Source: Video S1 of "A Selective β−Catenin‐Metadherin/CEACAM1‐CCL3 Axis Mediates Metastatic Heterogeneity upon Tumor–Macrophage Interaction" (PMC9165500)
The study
The authors compare a highly metastatic (HM) and a non-metastatic (NM) subline of the human ovarian cancer line HEYA8, and use mice, patient samples and live single-cell imaging to study how such cells and macrophages affect each other.

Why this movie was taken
It follows individual HM cells cultured in direct contact with macrophages derived from the human monocytic line THP1. The caption says the macrophages express histone H2B-GFP (green, chromatin); HM cells are unlabelled and seen only in the grey transmitted-light image. It mentions white and yellow arrows on two HM cells; none is visible in the first or last frame. Single panel, 10x objective, no scale bar. The printed clock (h:m:s) runs from 00:49:30 to 02:28:00. The methods give one image every 10 min, which seems too sparse for the number of distinct frames, so the interval is uncertain. It is also unsure whether the file is one continuous field, and which cell the rounded green-labelled one is, beyond the caption's colour key.

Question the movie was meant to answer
How do individual cancer cells behave over time when cultured with macrophages?

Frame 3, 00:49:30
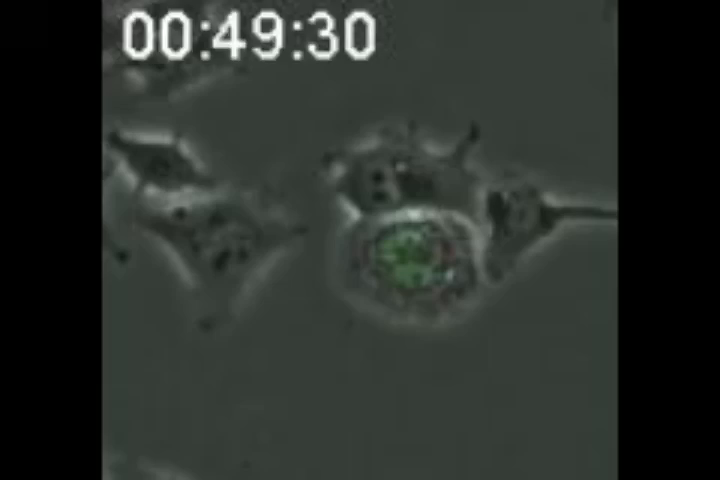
This is a co-culture of two adherent cell types: highly metastatic HEYA8 ovarian cancer cells and macrophages differentiated from THP1 monocytes. The cancer cells crawl by extending actin-driven protrusions, gripping the substrate and pulling up the rear. In other settings, macrophages probe neighbours with surface receptors, engulf targets or nibble at their membranes, and secrete factors that change tumour cell motility and survival. Direct contact allows both routes, so the movie asks whether individual cancer cells ignore the macrophage, leave it, cling to it, attack it or are taken up by it.

At the start, one macrophage, identified by H2B-GFP in its chromatin, is already touching two unlabelled, presumably HM, cells. Its chromatin fills a broad, patchy nucleus without condensed chromosomes, which argues against mitosis or a shrunken apoptotic nucleus. The cell body is rounded and granular, probably full of vesicles, and its bright rim suggests that it is thicker than its neighbours. One HM cell lies along its upper edge with short protrusions; the other abuts its side and sends a long, thin process away from it. Other unlabelled cells nearby are spread and angular, so they look attached and viable. Both contacting cells still have distinct outlines outside the macrophage, so I see no engulfment yet, and one frame cannot show who initiated contact.

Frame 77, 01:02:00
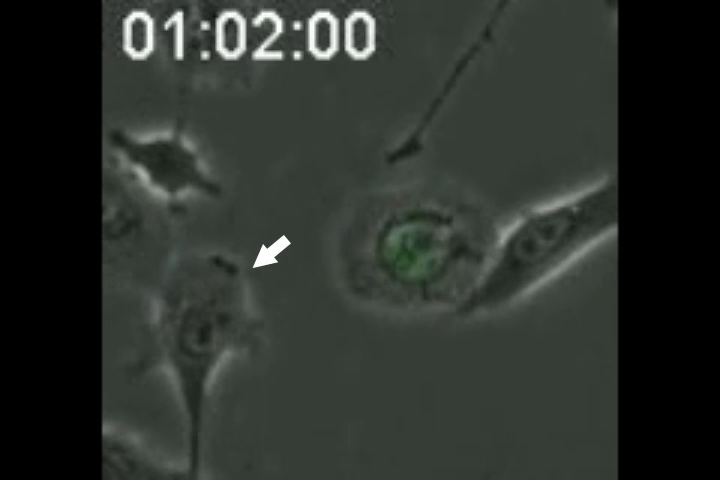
Both contacting cancer cells stay motile beside the macrophage. One detaches and the other slides around it, so contact here led to neither engulfment nor obvious death. The side cell first contracts and then crawls out of view, leaving a long, thin tail with its tip just above the macrophage. The cell body probably advances faster than its rear adhesions release. The upper cell, recognisable by its paired nucleoli, passes to the macrophage's side and becomes a spindle pointing away, one flank still touching.

The macrophage hardly moves. Its rim dims and its margin widens, suggesting that it has flattened, while its chromatin remains uncondensed.

The arrowed free cell shifts away from its compact neighbour, alternating between spindle and fan shapes. It is motile without touching this macrophage, so contact is not needed for movement at that moment.

Taken as 12.5 minutes, these moves are implausibly fast for crawling. The clock advances 30 seconds per image, so this interval holds 25 image steps; if each is really 10 minutes, it lasts about four hours, which fits crawling better.

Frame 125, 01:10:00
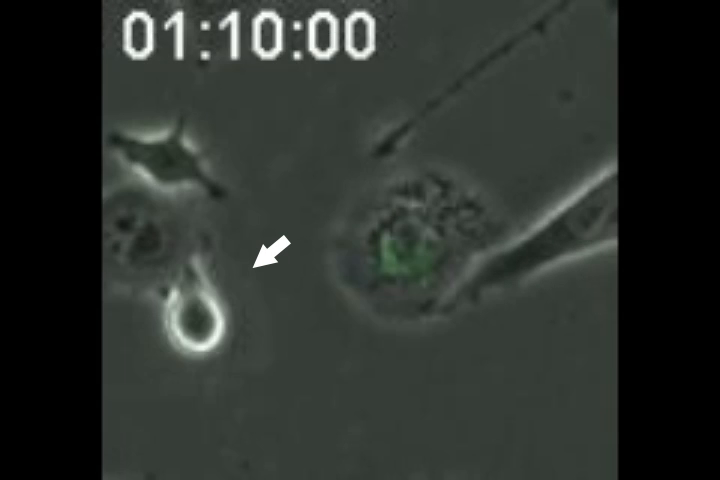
The arrowed cancer cell abruptly gives up its spread, crawling shape and rounds up. It first narrows from a fan to a spindle and reaches back toward its compact neighbour, its edges turning ruffled or blebby. Late in the interval it draws in its long rear process and becomes a smooth, bright-rimmed ball tethered by a short strand. Such rounding requires adhesion loss and strong cortical actomyosin tension. Mitotic entry is the likeliest explanation: the outline is smooth and unfragmented. No chromosomes are resolved, however, so detachment or early death remains possible. It did this without touching the labelled macrophage, although soluble factors could still act.

The other HM cell backs off to a narrow contact, then extends again along the macrophage's flank, so this contact is dynamic and does not immobilise it. The macrophage stays put while dark granules gather beside its nucleus. Its H2B-GFP keeps about the same area but changes from a rounded patch to a broader, notched band, perhaps because the nucleus turns or is indented or partly masked by the granules. The granules could be vesicles or lipid droplets, but I see no uptake of a cancer cell.

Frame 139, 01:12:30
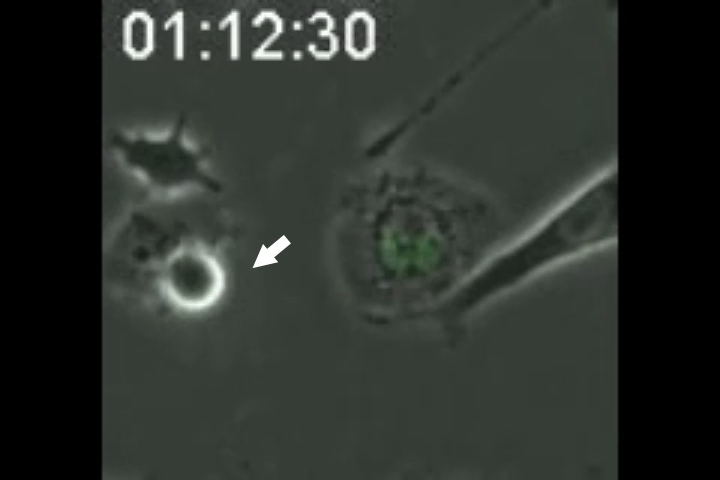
The arrowed cancer cell completes its rounding and closes onto its neighbour. Its tether shortens quickly early in the interval, then the ball drifts further until it overlaps the neighbour's margin. Retraction of the tether under actomyosin tension probably reels in the weakly attached cell, though the neighbour could also be pulling. The neighbour shows no clear H2B-GFP, so it is presumably another cancer cell.

The smooth, unfragmented outline still fits mitosis, but with no furrow or resolved chromosomes, detachment or early death remains open. Overlap alone does not establish engulfment.

At the macrophage, the spindle-shaped HM cell probes rather than settles: its slender tip reaches beneath the macrophage, draws back, and reaches beneath it again one step later, ending with a thin process under the margin and a short spur at its side. Granules redistribute around the macrophage's uncondensed nucleus, suggesting vesicle traffic without visible uptake.

The cell has now stayed round for five image steps, about 50 minutes if each is a 10-minute image, which suits mitosis far better than the printed 2.5 minutes.

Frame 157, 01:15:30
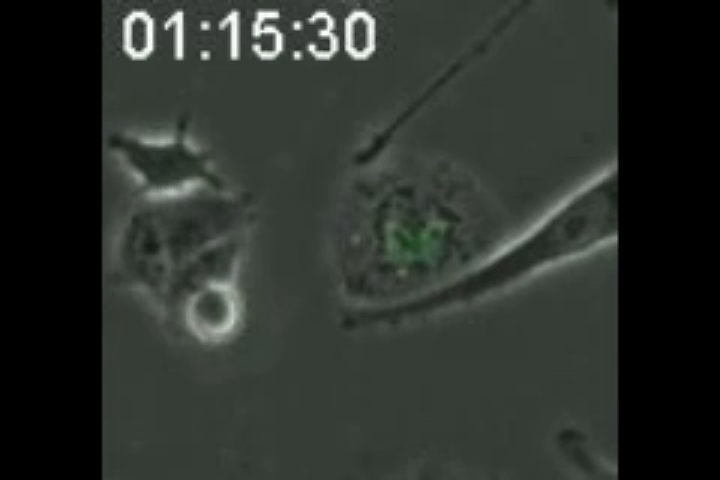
The arrowed cancer cell abruptly ends its fully rounded state. It stays a smooth ball at first, then within one image step a darker, flatter lobe appears beside a shrunken, bright-rimmed remainder. The lobe spreads over or against the large neighbour, while the rest becomes a smaller ball attached by thin strands. Division is my favoured reading: one daughter is re-spreading as its cortex relaxes and adhesions re-form, while the other is still round. The remaining ball is about four-fifths of the mother's diameter, close to half its volume, as one of two daughters should be, and a thin bright line begins to bound the lobe. However, I cannot see a cleavage furrow or two separate nuclei, so partial re-spreading of one cell remains possible. There is no obvious fragmentation, which makes death less likely.

The spindle-shaped HM cell commits to the process it has been probing beneath the macrophage. The process lengthens along that margin, the side spur is lost, and it ends as one smooth arm, probably guided by the shared edge. The macrophage stays in place with uncondensed chromatin, and its lower border straightens against the arm. The longer contact shows no visible engulfment in either direction.

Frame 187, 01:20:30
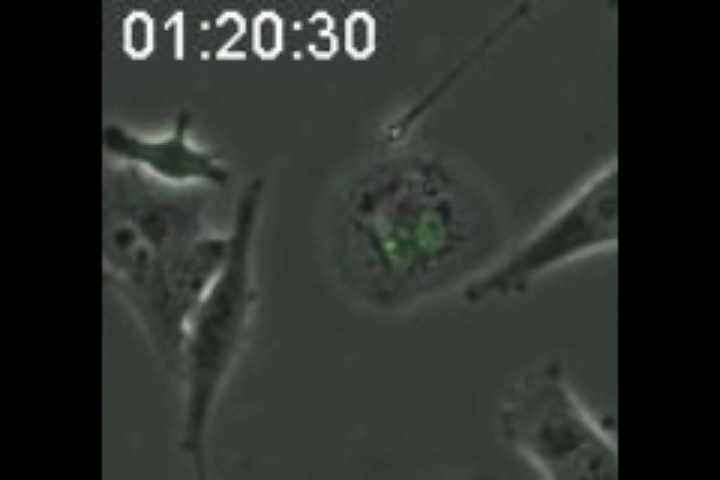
The remaining ball re-enters the adherent state, so it was a living cell, neither dying nor engulfed. It first elongates, then quickly flattens into a broad cell with internal detail, and finally narrows into a long spindle against its neighbour. This order fits mitotic exit: cortical tension falls, adhesions re-form and the cell polarises again. The flatter lobe above it contains a dark, nucleolus-like spot and is separated by a bright boundary, which strengthens the case for a second daughter. Its border with the large neighbour is unclear, however, so two daughters are likely rather than proven.

The HM arm beneath the macrophage holds at first, then retracts abruptly, probes again with a thin tip and ends short and knobbly near the flank. Its hold was therefore reversible. The macrophage stays put without following it; its border relaxes into a rounder, flatter margin, and its chromatin remains uncondensed. Another unlabelled cell advances into the open space below, led by a broad lamella.

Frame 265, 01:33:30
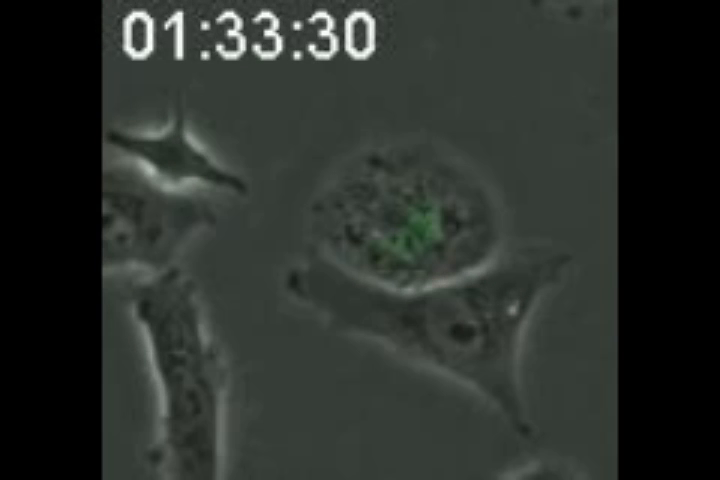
The HM cell turns its probing arm into full-body migration along the macrophage. Its knobbly tip broadens into a lamella and follows the macrophage's lower border, then the nucleus arrives, and finally the rear pulls in. It ends as a triangular cell cupped beneath the macrophage, suggesting that contact guides or holds its front without stopping locomotion. Meanwhile it briefly bridges to the unlabelled cell below, which then withdraws, whereas the macrophage contact lasts and lengthens.

The macrophage stays in place, its border now moulded against the HM cell. Its chromatin remains uncondensed, and both outlines remain distinct, so there is still no engulfment.

The departed HM cell's tail finally detaches; its tip thickens and recoils away from the macrophage, consistent with delayed rear-adhesion release. Near the presumed division, a separate tapered cell appears midway between the spindle and the large neighbour, supporting two daughters. The pair then aligns so closely that their boundary is lost, probably through overlap; fusion cannot be excluded.

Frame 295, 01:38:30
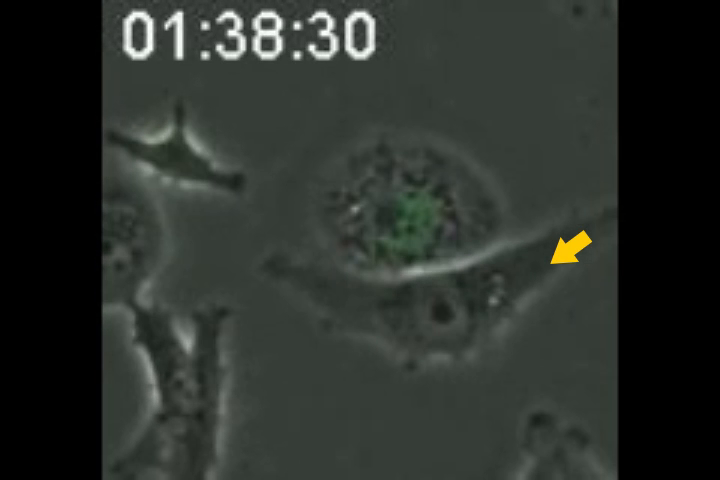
The HM cell cupped beneath the macrophage, now arrowed by the authors, commits to one axis along the shared border. Its front past the macrophage's side broadens first. The free corner pointing away then collapses quickly, leaving a rounded, ruffled edge, and the front lengthens into a process that leaves the field. Competing protrusions usually resolve this way: Rac-driven actin growth wins at one end while actomyosin contraction retracts the others. The opposite tip also holds, so the cell is stretched rather than simply moving off, and its nucleus shifts only slightly. Contact probably favours protrusion along the border, though chance polarisation is possible.

The macrophage stays put with uncondensed chromatin, its granules gathering closer around the nucleus. Both outlines remain distinct, without visible uptake.

In the presumed daughter pair, a gap opens between two parallel tips. This favours overlapping cells over fusion, although one forked cell is possible. Their large neighbour withdraws its lamella and rounds its margin.

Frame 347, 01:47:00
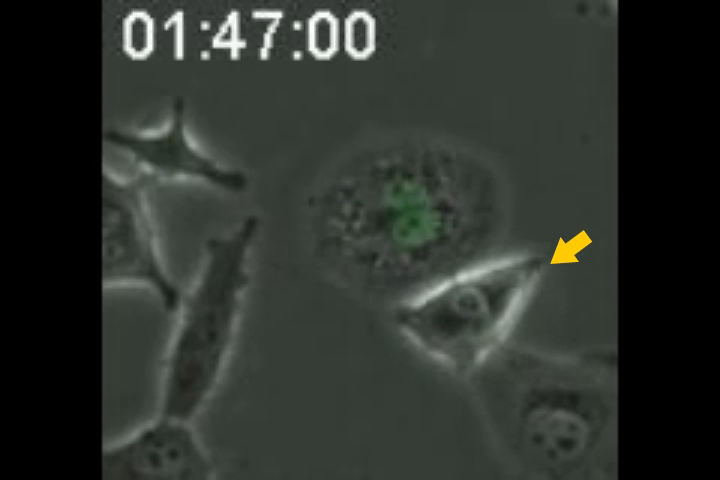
The stretched HM cell abruptly loses its hold on the substrate and contracts. At first it elongates further, its trailing tip thinning and nearly meeting the spindle cell while its nucleus edges closer to the macrophage. Then both long ends pull in within a single image step, leaving a compact, bright-rimmed triangle, probably thicker, with a smaller nucleus. Strong actomyosin contraction plus adhesion release would do this. Another unlabelled cell reaches its free side just beforehand, so contact-triggered retraction is plausible, but early mitotic rounding is too. A nucleolus-like spot persists, and there is no blebbing or fragmentation to indicate death.

The macrophage neither follows nor engulfs it. It spreads a thin margin into part of the vacated space and still touches the HM cell. Its H2B-GFP shows two parts but stays uncondensed, suggesting an indented nucleus or two nuclei rather than mitosis.

In the presumed daughter pair, one forked tip thins and withdraws while the other lengthens into a spindle. A sharp boundary then separates that spindle from a nucleated cell behind, so these are two cells rather than one forked or fused cell.

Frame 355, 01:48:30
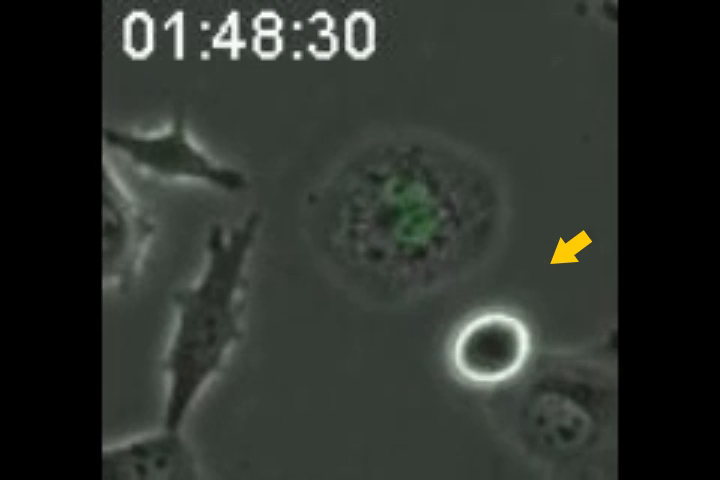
The arrowed HM cell completes its rounding and lets go of the macrophage. Its triangular corners vanish first, leaving a lopsided bright-rimmed body that tightens into a smooth, slightly oval ball within the next steps, as adhesion release and rising cortical tension would produce. The ball shifts away, opening a gap from the macrophage and settling at the unlabelled neighbour's edge. Mitotic entry is now my preferred reading over contact-triggered retraction. The nucleolus-like spot is lost from view, which fits nuclear disassembly, although a thick round cell would also hide it. No chromosomes are visible, so simple detachment or early death remains possible.

The macrophage neither follows nor holds the cell; its freed margin rounds up while its chromatin stays two-lobed and uncondensed. Release of the HM cell therefore came without visible engulfment.

The image changes only at 30-second clock steps, so at 10 minutes per step this rounding took tens of minutes, plausible for mitosis.

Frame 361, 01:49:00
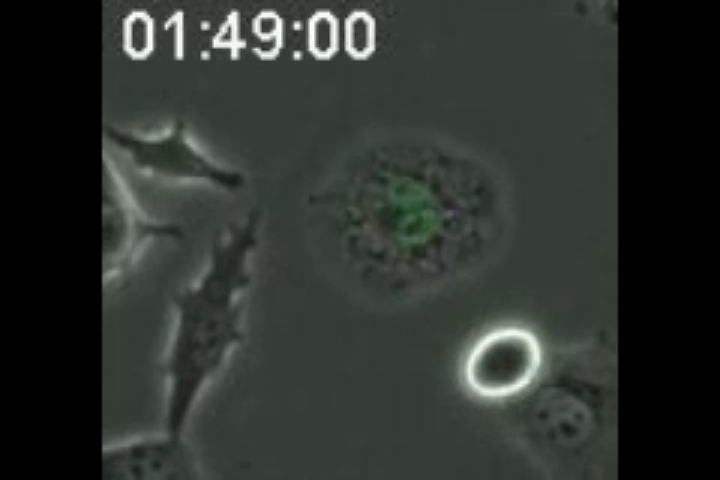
The rounded HM cell stays under high cortical tension and moves further from the macrophage, widening the gap between them. In this single image step it shifts by about a quarter of its diameter and becomes more clearly oval. With few adhesions left, it is more likely carried or pulled than crawling. The unlabelled neighbour's near margin draws back slightly in the same direction, so the ball may be riding on that edge. The oval shape could be early anaphase elongation, but it was already slightly oval, and there is no furrow or visible chromosome. Its smooth, unblebbed rim still fits mitosis better than death.

The macrophage sends nothing after it: the border facing the ball straightens, granules reshuffle, and the chromatin stays uncondensed. Elsewhere the large cell near the presumed daughters pushes out a thin process, and the spindle cell draws in one of its two prongs, both ordinary protrusion turnover without macrophage contact.

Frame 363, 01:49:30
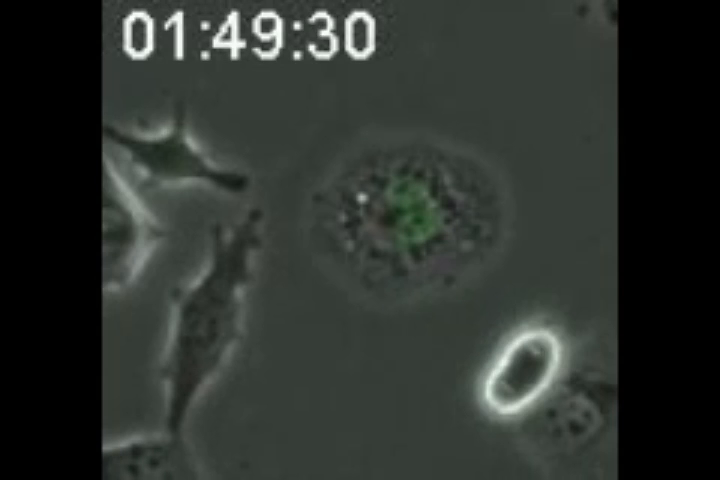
The rounded HM cell has probably entered anaphase and is beginning cytokinesis. In one image step it stretches from a short oval into a clear oblong, and one flank dents slightly near the middle, as expected when spindle forces elongate the cell and an equatorial actomyosin ring starts to pull in. Two matched bright bars, each near a pole and lying across the long axis, may mark the separating chromosome sets, though unlabelled chromatin cannot be confirmed at this magnification. The elongation I called ambiguous last time now fits division much better than detachment or death, but the furrow is still shallow and mostly one-sided.

This cell reached this stage after macrophage contact had ended, so contact did not prevent its likely division; whether contact promoted it cannot be judged. The macrophage stays put, with uncondensed chromatin and a small bright vesicle-like spot newly visible among its granules. The large cell near the presumed daughters retracts its thin process, so that protrusion was transient.

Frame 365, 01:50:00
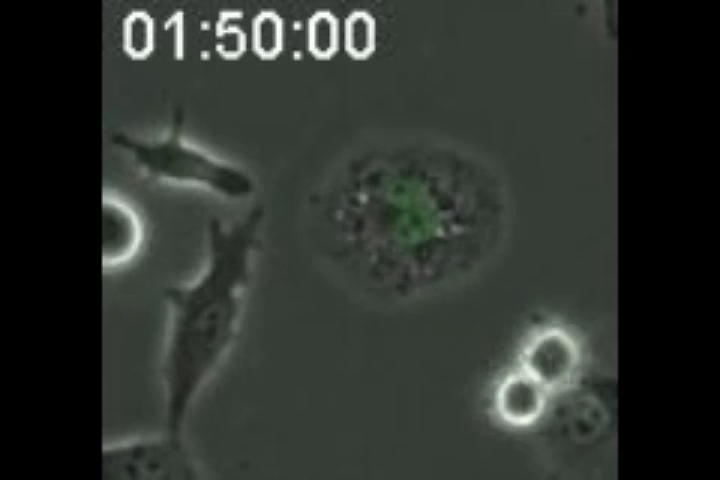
The HM cell that had been cupped beneath the macrophage has cleaved in two. In one image step its shallow furrow closes as far as this image can show, and the oblong becomes two smooth, bright-rimmed round daughters pressed together where the equator was. An actomyosin ring constricting midway between the separated chromosomes would do this. Detachment, death and contact-triggered retraction can now be set aside as explanations for its earlier rounding. Cleavage is not yet separation: the daughters may still share a thin midbody bridge, since final abscission usually comes much later and is not resolved here. Furrow closure usually takes several minutes in human cells, so a 10-minute step fits better than the printed 30 seconds.

The large cell near the presumed daughters also abruptly gives up its spread shape, leaving a smooth, bright-rimmed ball partly outside the field. Mitotic rounding is likely, away from macrophage contact, but detachment is possible. The macrophage stays put, its granules reshuffling around uncondensed chromatin, and does not approach the new daughters.

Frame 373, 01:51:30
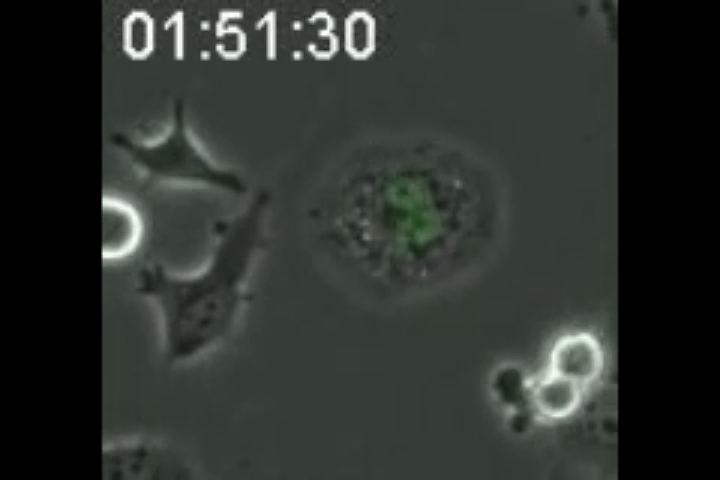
One daughter of the HM cleavage has begun to re-attach. Both stay as tight, bright-rimmed balls for one step, the upper lengthening slightly. The lower then abruptly sends out a dark, elongated lobe, which ends as two rounded lobes on narrow necks. Falling cortical tension at mitotic exit probably lets blebs or actin-driven protrusions escape and grip the substrate. Both balls remain whole and smooth, which argues against death, though shed fragments cannot be excluded. Here the lobe is only part of one daughter, because two round bodies are already present beside it. The unlabelled neighbour slips mostly out of view.

The spindle-shaped cell of the presumed first daughter pair suddenly releases its long tail and pulls it in, then ruffles toward the rounded cell at the field edge, suggesting repolarisation after rear-adhesion release. That rounded cell stays smooth, without a visible furrow, still fitting mitosis.

The macrophage reshuffles granules around uncondensed chromatin and does not approach the daughters.

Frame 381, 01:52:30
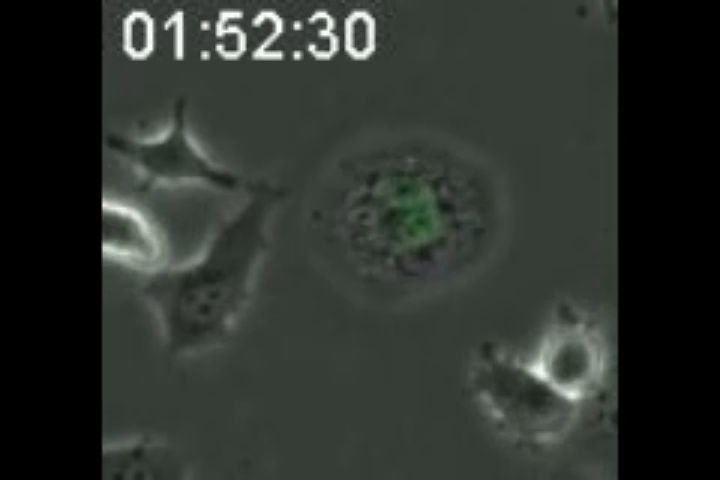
Both daughters of the HM cleavage are now leaving the rounded state, the lower ahead of the upper. In the first step the lower daughter's ball flattens into its dark lobes, which break into ragged, finger-like projections, while the upper only becomes teardrop-shaped. In the next, the lower is a broad cell with a scalloped margin, and the upper loses most of its bright rim and puts out a small process. This fits mitotic exit: cortical tension falls, adhesions re-form and actin protrusions grip the substrate. The earlier lobes therefore belonged to a living, spreading daughter and were not shed fragments. A bright seam still separates the pair; any midbody is unresolved.

The rounded cell at the field edge suddenly elongates toward the presumed daughter of the first arrowed cell, with no visible furrow. Anaphase elongation or early re-spreading could explain this. That first-division daughter, no longer a spindle, stretches its upper tip to the tip of the compact, spiky cell and approaches the macrophage.

The macrophage stays put, chromatin uncondensed, without approaching the daughters.

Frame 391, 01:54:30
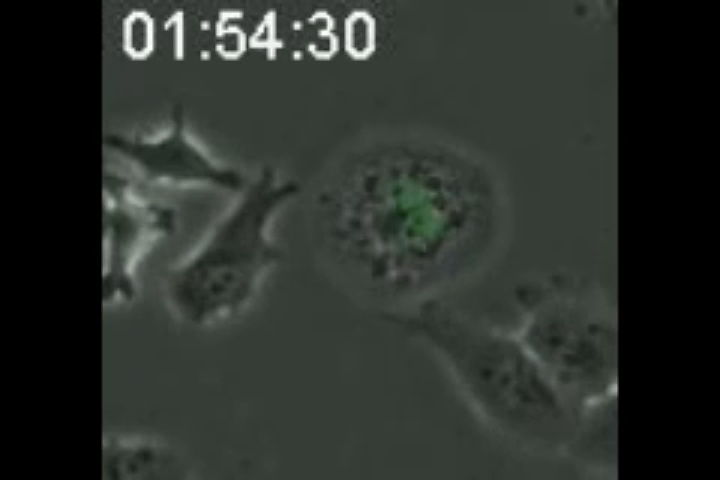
Both HM daughters complete re-spreading, and the lower one polarises back toward the macrophage its mother left. The upper daughter loses its bright rim first, while the lower's ragged margin smooths into a tapered front whose tip reaches the macrophage's lower edge. Rac-driven actin growth and new adhesions probably drive this. Because the macrophage stays put, the daughter made the approach; attraction is possible, but so is simple extension into open space. Nucleolus-like spots emerge in both daughters, fitting nuclear reassembly, and the seam between them dims as they flatten; abscission remains unresolved.

The rounded cell at the field edge probably divided too: its elongated form gives way to a smaller ball with a second bright-rimmed body beside it, then ragged processes. Anaphase therefore now fits its earlier elongation better than re-spreading.

The presumed daughter of the first arrowed cell, lying between it and the macrophage, forks its tip toward the macrophage, then pulls in its rear. Macrophage granules gather into coarser clumps around uncondensed chromatin, without visible uptake.

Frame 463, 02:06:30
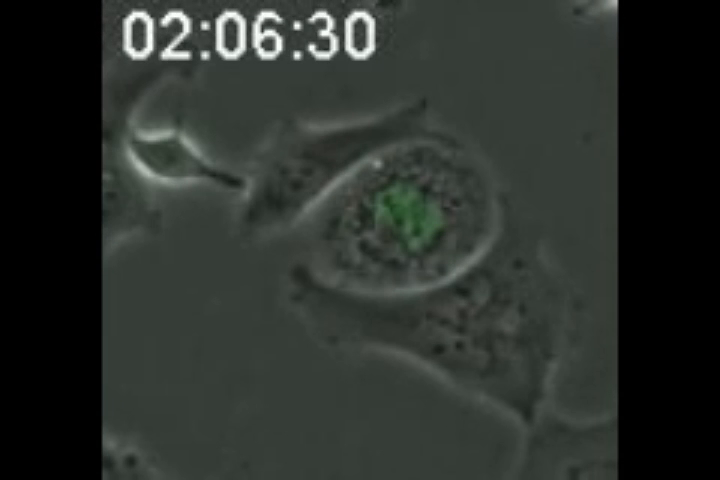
The two HM daughters become one cell again: their cleavage fails late, which makes a binucleate cell the best reading. After both have re-spread, the seam between them shortens from its far end toward the notch facing the macrophage and is gone about six image steps after re-spreading began to look complete near 01:53:00. What remains has one continuous outline, with two nucleus-like ovals, each with nucleoli, lying side by side. Furrow regression, or fusion of daughters still joined by a bridge, would do this. Counted from furrowing it takes about 13 steps, roughly two hours at 10 minutes each; in human hepatocyte organoids, regressing furrows reopen 0.5 to 2.5 hours after furrowing begins (PMC11090133). Tight overlap is less likely but needs a membrane marker to exclude.

This binucleate cell keeps a thin process under the macrophage that later broadens into a lamella. From the other side, the presumed daughter of the first arrowed cell touches with its forked tip, slides one process along the upper border, then brings its nucleus up and shortens its rear. Such border-following favours contact guidance, through adhesion or confinement.

The macrophage stays put but is moulded into a teardrop. Its uncondensed chromatin keeps its area while its H2B-GFP brightens somewhat. I see no uptake. The compact, spiky cell withdraws processes and thickens late on; contraction or early mitotic rounding could explain this.

